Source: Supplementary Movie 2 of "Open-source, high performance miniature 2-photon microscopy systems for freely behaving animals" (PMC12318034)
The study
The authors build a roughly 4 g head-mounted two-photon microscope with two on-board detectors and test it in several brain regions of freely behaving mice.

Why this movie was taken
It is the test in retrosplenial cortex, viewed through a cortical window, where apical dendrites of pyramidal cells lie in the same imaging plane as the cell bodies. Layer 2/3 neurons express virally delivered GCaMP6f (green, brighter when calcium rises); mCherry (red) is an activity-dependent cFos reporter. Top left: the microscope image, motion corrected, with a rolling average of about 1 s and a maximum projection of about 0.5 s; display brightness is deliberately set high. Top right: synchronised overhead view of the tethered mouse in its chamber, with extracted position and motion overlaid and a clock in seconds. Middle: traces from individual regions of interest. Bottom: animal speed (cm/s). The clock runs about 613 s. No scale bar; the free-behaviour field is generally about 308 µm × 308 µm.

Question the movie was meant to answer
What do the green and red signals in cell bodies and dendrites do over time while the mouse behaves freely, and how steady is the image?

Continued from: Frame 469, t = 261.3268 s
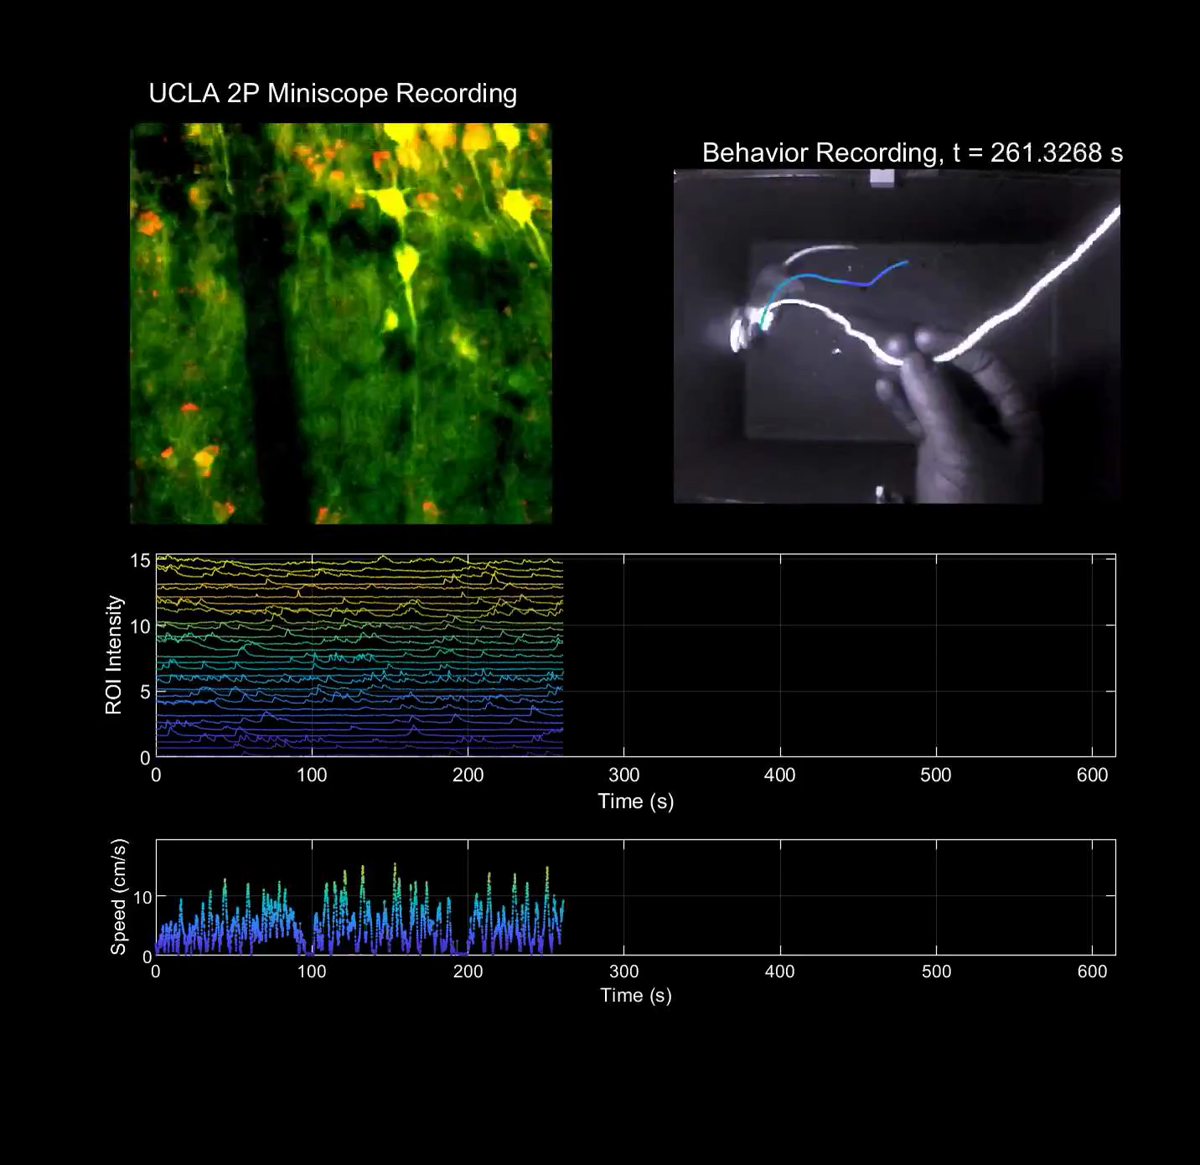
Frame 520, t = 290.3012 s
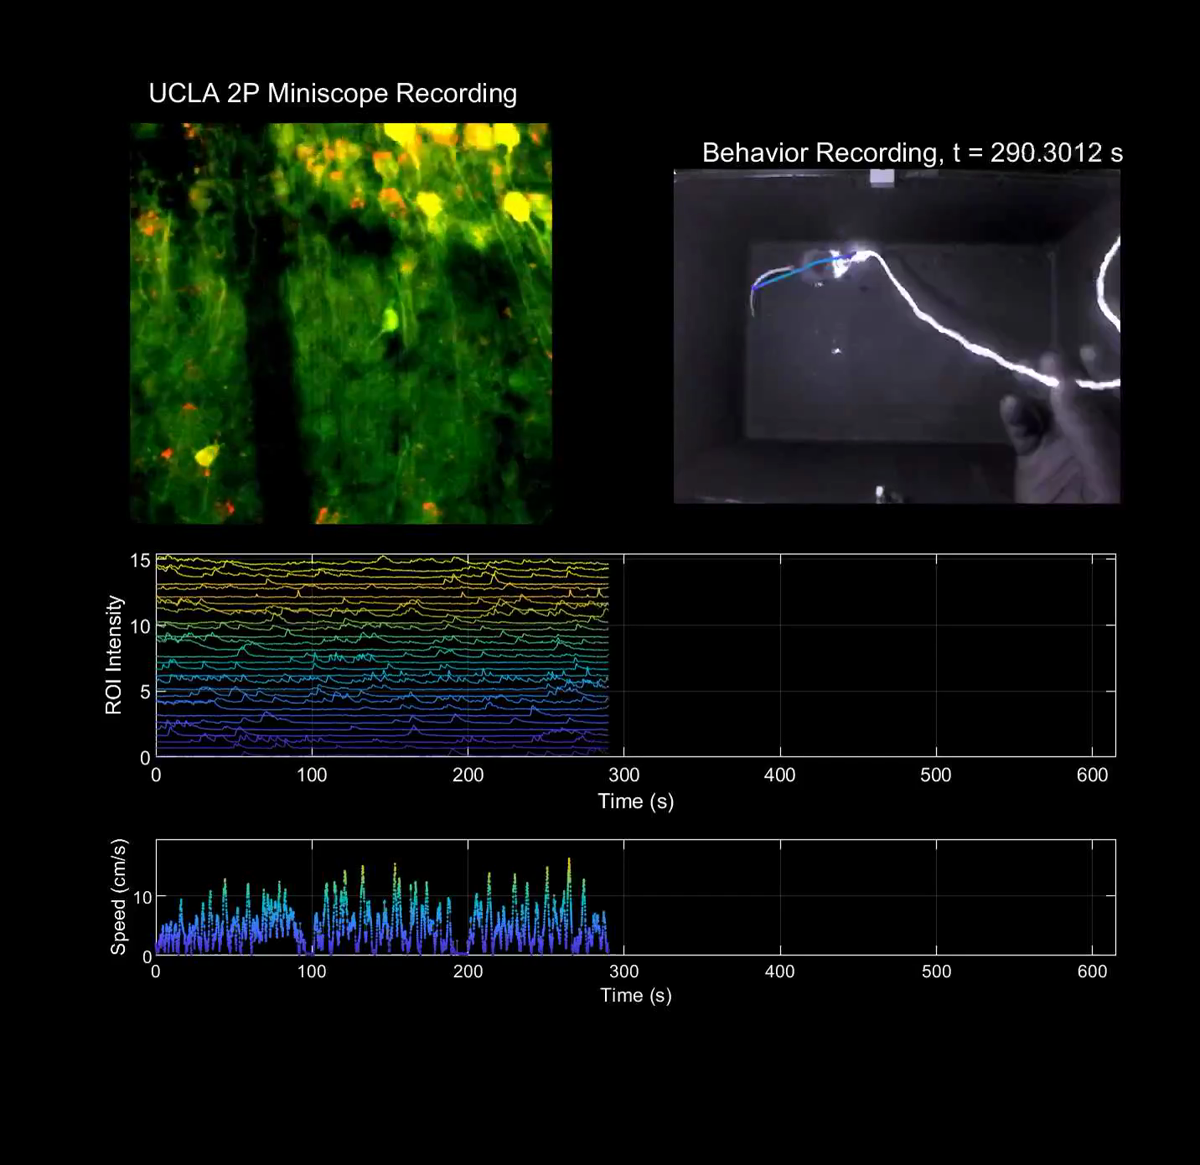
The active group breaks up cell by cell, so these retrosplenial neurons share a period of activity without being locked together. The star-shaped cell leaves first: its GCaMP6f signal starts to fall at about 264-266 s and it is mainly mCherry again by about 280 s, another sign that it carries the cFos reporter. The soma just below it stays strongly bright for longer, through the fastest run so far (about 16 cm/s at 265 s), a near-stop in the corner and the return run, and only declines from about 278 s to fade by 290 s. Nearly 30 s of sustained brightness implies repeated firing, and its indifference to running and stopping argues against speed as its main drive.

Other cells take over. A soma in the crowded layer directly above the star-shaped cell is bright from about 270 to 284 s, the field-edge cell stays bright throughout, and the mCherry cell beyond the vessel flares repeatedly and most strongly at 280-286 s. The rounded soma in the open neuropil is prominent again at 290 s, with a short process. The same cells are thus recruited repeatedly under changing inputs, but heading, place and chance remain unresolved. The mCherry somata and vessel shadow stay registered.

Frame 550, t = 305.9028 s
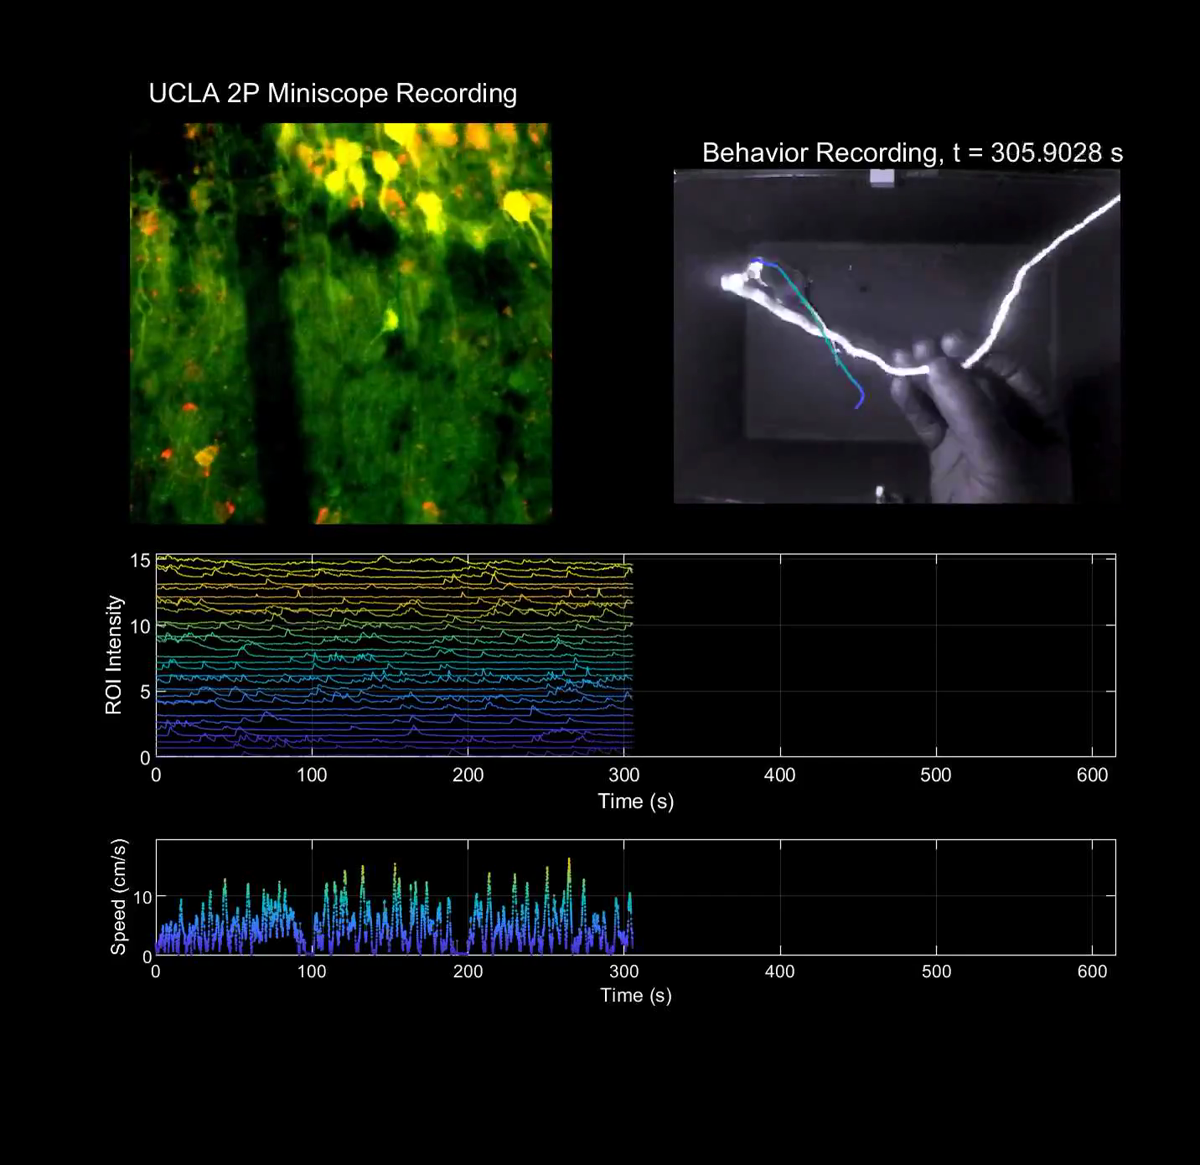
Retrosplenial activity shifts from cells in the open neuropil to a group in the crowded soma layer. Around 292-295 s, as the mouse pauses by the wall and begins to turn, the mCherry cell beyond the vessel is still strongly GCaMP6f-bright, a thin process runs on from it, and separate processes beside the vessel light up. They are fading by 298 s, and the cell has returned largely to mCherry by 306 s, consistent with its calcium falling while its slow cFos reporter persists.

The rounded soma in the neuropil stays prominent with its short tapering process, while long processes from the crowded layer briefly pass beside it. A connection to them is not clear, so they do not settle whether it is a pyramidal cell.

Several neighbouring somata on the vessel side of the crowded layer brighten from about 298 s and stay prominent through the run across, the turn and the run back at about 10 cm/s. Shared input could recruit them, but sustained activity across opposite headings argues against narrow heading tuning as the sole drive. The mCherry landmarks stay registered and keep their brightness, so refocusing is an unlikely explanation.

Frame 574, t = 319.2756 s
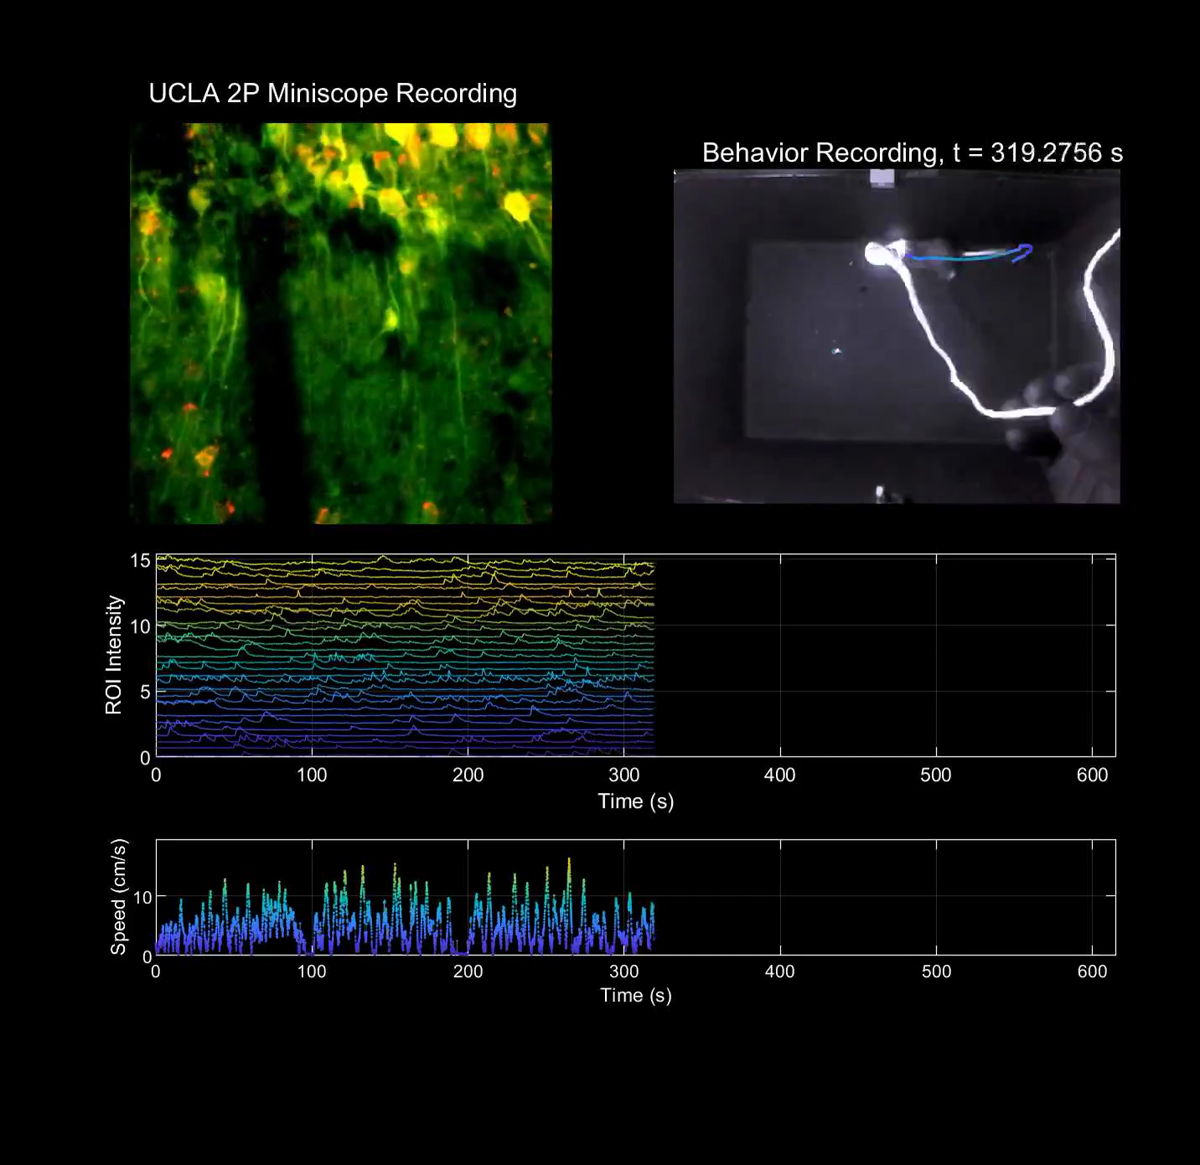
Retrosplenial activity spreads back across the vessel while the group in the crowded layer starts to break up. At about 307-309 s, as the mouse turns at the end of the chamber, a soma beyond the vessel fills its descending process, and a mCherry-positive neighbour nearer the field edge follows. A long thin process lower on that side lights up too and is gone by 310 s. That first soma was bright at about 168 s without this process, so its parent is uncertain and may lie out of plane.

From about 311 s, as the mouse runs along the wall, the large soma beside the vessel fires again with its long descending dendrite, which runs almost alongside the earlier process but only a few micrometres away. The two flashes are therefore two neighbouring dendrites and not one that fired twice. This dendrite has largely faded by 317 s while its soma is still bright. At 315 s the soma just above the round cell joins, along with a long descending dendrite. Soma and dendrite rising together again suggests back-propagating spikes.

By 319 s, after the corner turn, several vessel-side somata have dimmed somewhat, whereas the star-shaped cell is beginning to brighten. The soma near the opposite field edge stays bright throughout. It was mainly mCherry at 244 s, so this is sustained activity more than high resting fluorescence. Such cell-by-cell changes do not suggest refocusing.

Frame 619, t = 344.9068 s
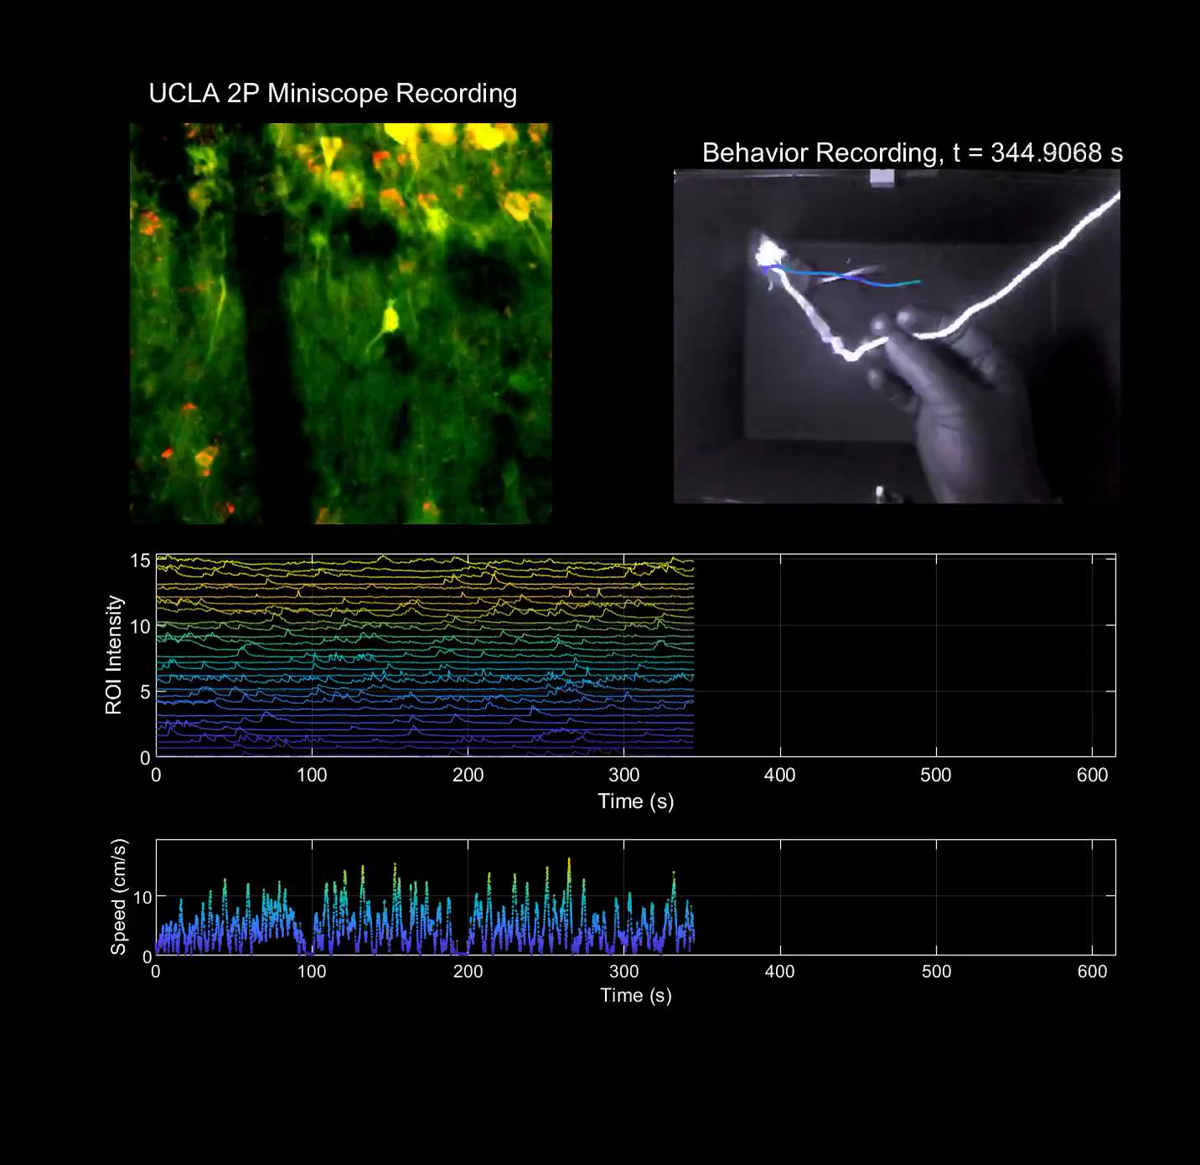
Retrosplenial activity passes from the crowded soma layer to a few cells in the open neuropil. From about 319 s the star-shaped cell becomes strongly GCaMP6f-bright again and stays so until about 333 s, a further episode for this mCherry-positive neuron. At about 324 s, as the mouse lingers by the wall, the group on the vessel side of that layer is bright again, so the dimming at 319 s was only a lull, and about a fifth of the soma layer is near saturation. As the mouse runs off, the group fades cell by cell, some members still bright at 330 s, and most have dimmed by about 340 s. Most dendrites lit beyond the vessel have dimmed by 328 s.

The round soma brightens strongly by 333 s, near a run peaking at about 14 cm/s. It remains prominent through the turn and return, which fits renewed firing and argues against a speed-only drive. By 345 s, short processes seem to leave both its poles; this fits a pyramidal cell, although a bipolar interneuron remains possible.

The soma near the field edge opposite the vessel loses its saturated GCaMP6f signal by about 328 s, leaving more mCherry visible, so its earlier brightness was activity. The mCherry somata stay registered.

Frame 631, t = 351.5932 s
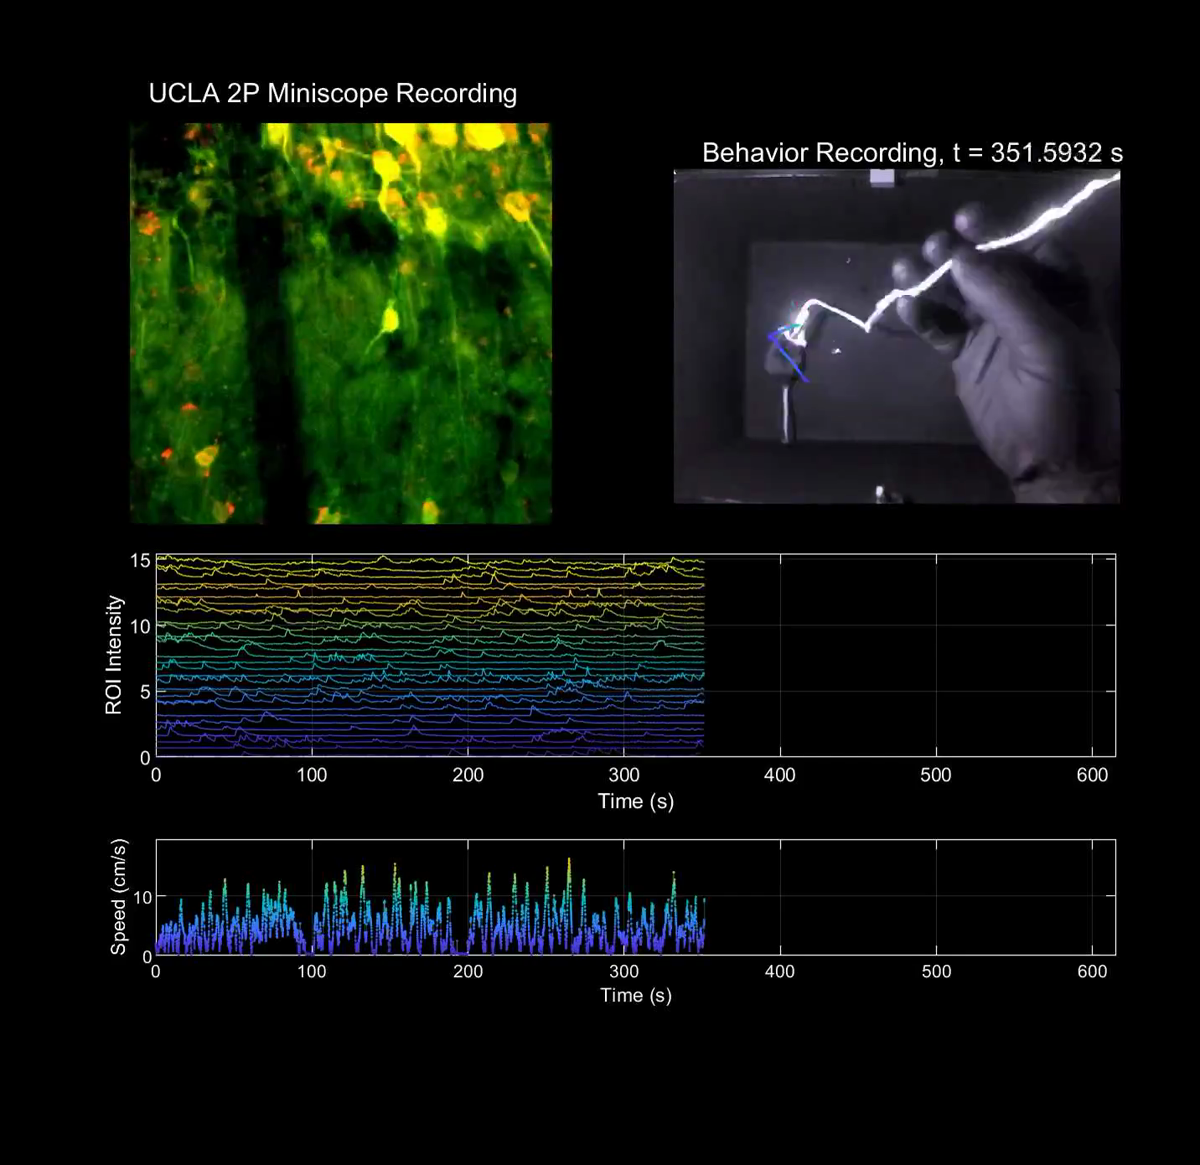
A pair of cells in the crowded retrosplenial layer becomes active together as the mouse runs down the chamber's end wall and turns back. A soma at the layer's lower edge, nearer the field edge than the star-shaped cell, brightens from about 347 s. By 349-351 s a second soma directly above the star-shaped cell is saturated with GCaMP6f and its proximal dendrites are filled, while a long dendrite stands out below. These are not the cells that fired together at 261 s: the star-shaped cell stays mainly mCherry, and the soma below the crowded layer stays dim. The cell above the star also fired at 270-284, 298-310 and around 324 s, so cells are reused in changing combinations. That points to selective recruitment, with shared input or chance both possible.

A soma at the far field edge flares around 347-349 s and then weakens. The round soma stays prominent through the reversal, again arguing against narrow heading tuning as its only drive. Beyond the vessel, one long process fades while another appears higher up without an equally bright soma, so its parent is probably out of plane. Running speed stays moderate, and the mCherry somata remain registered.

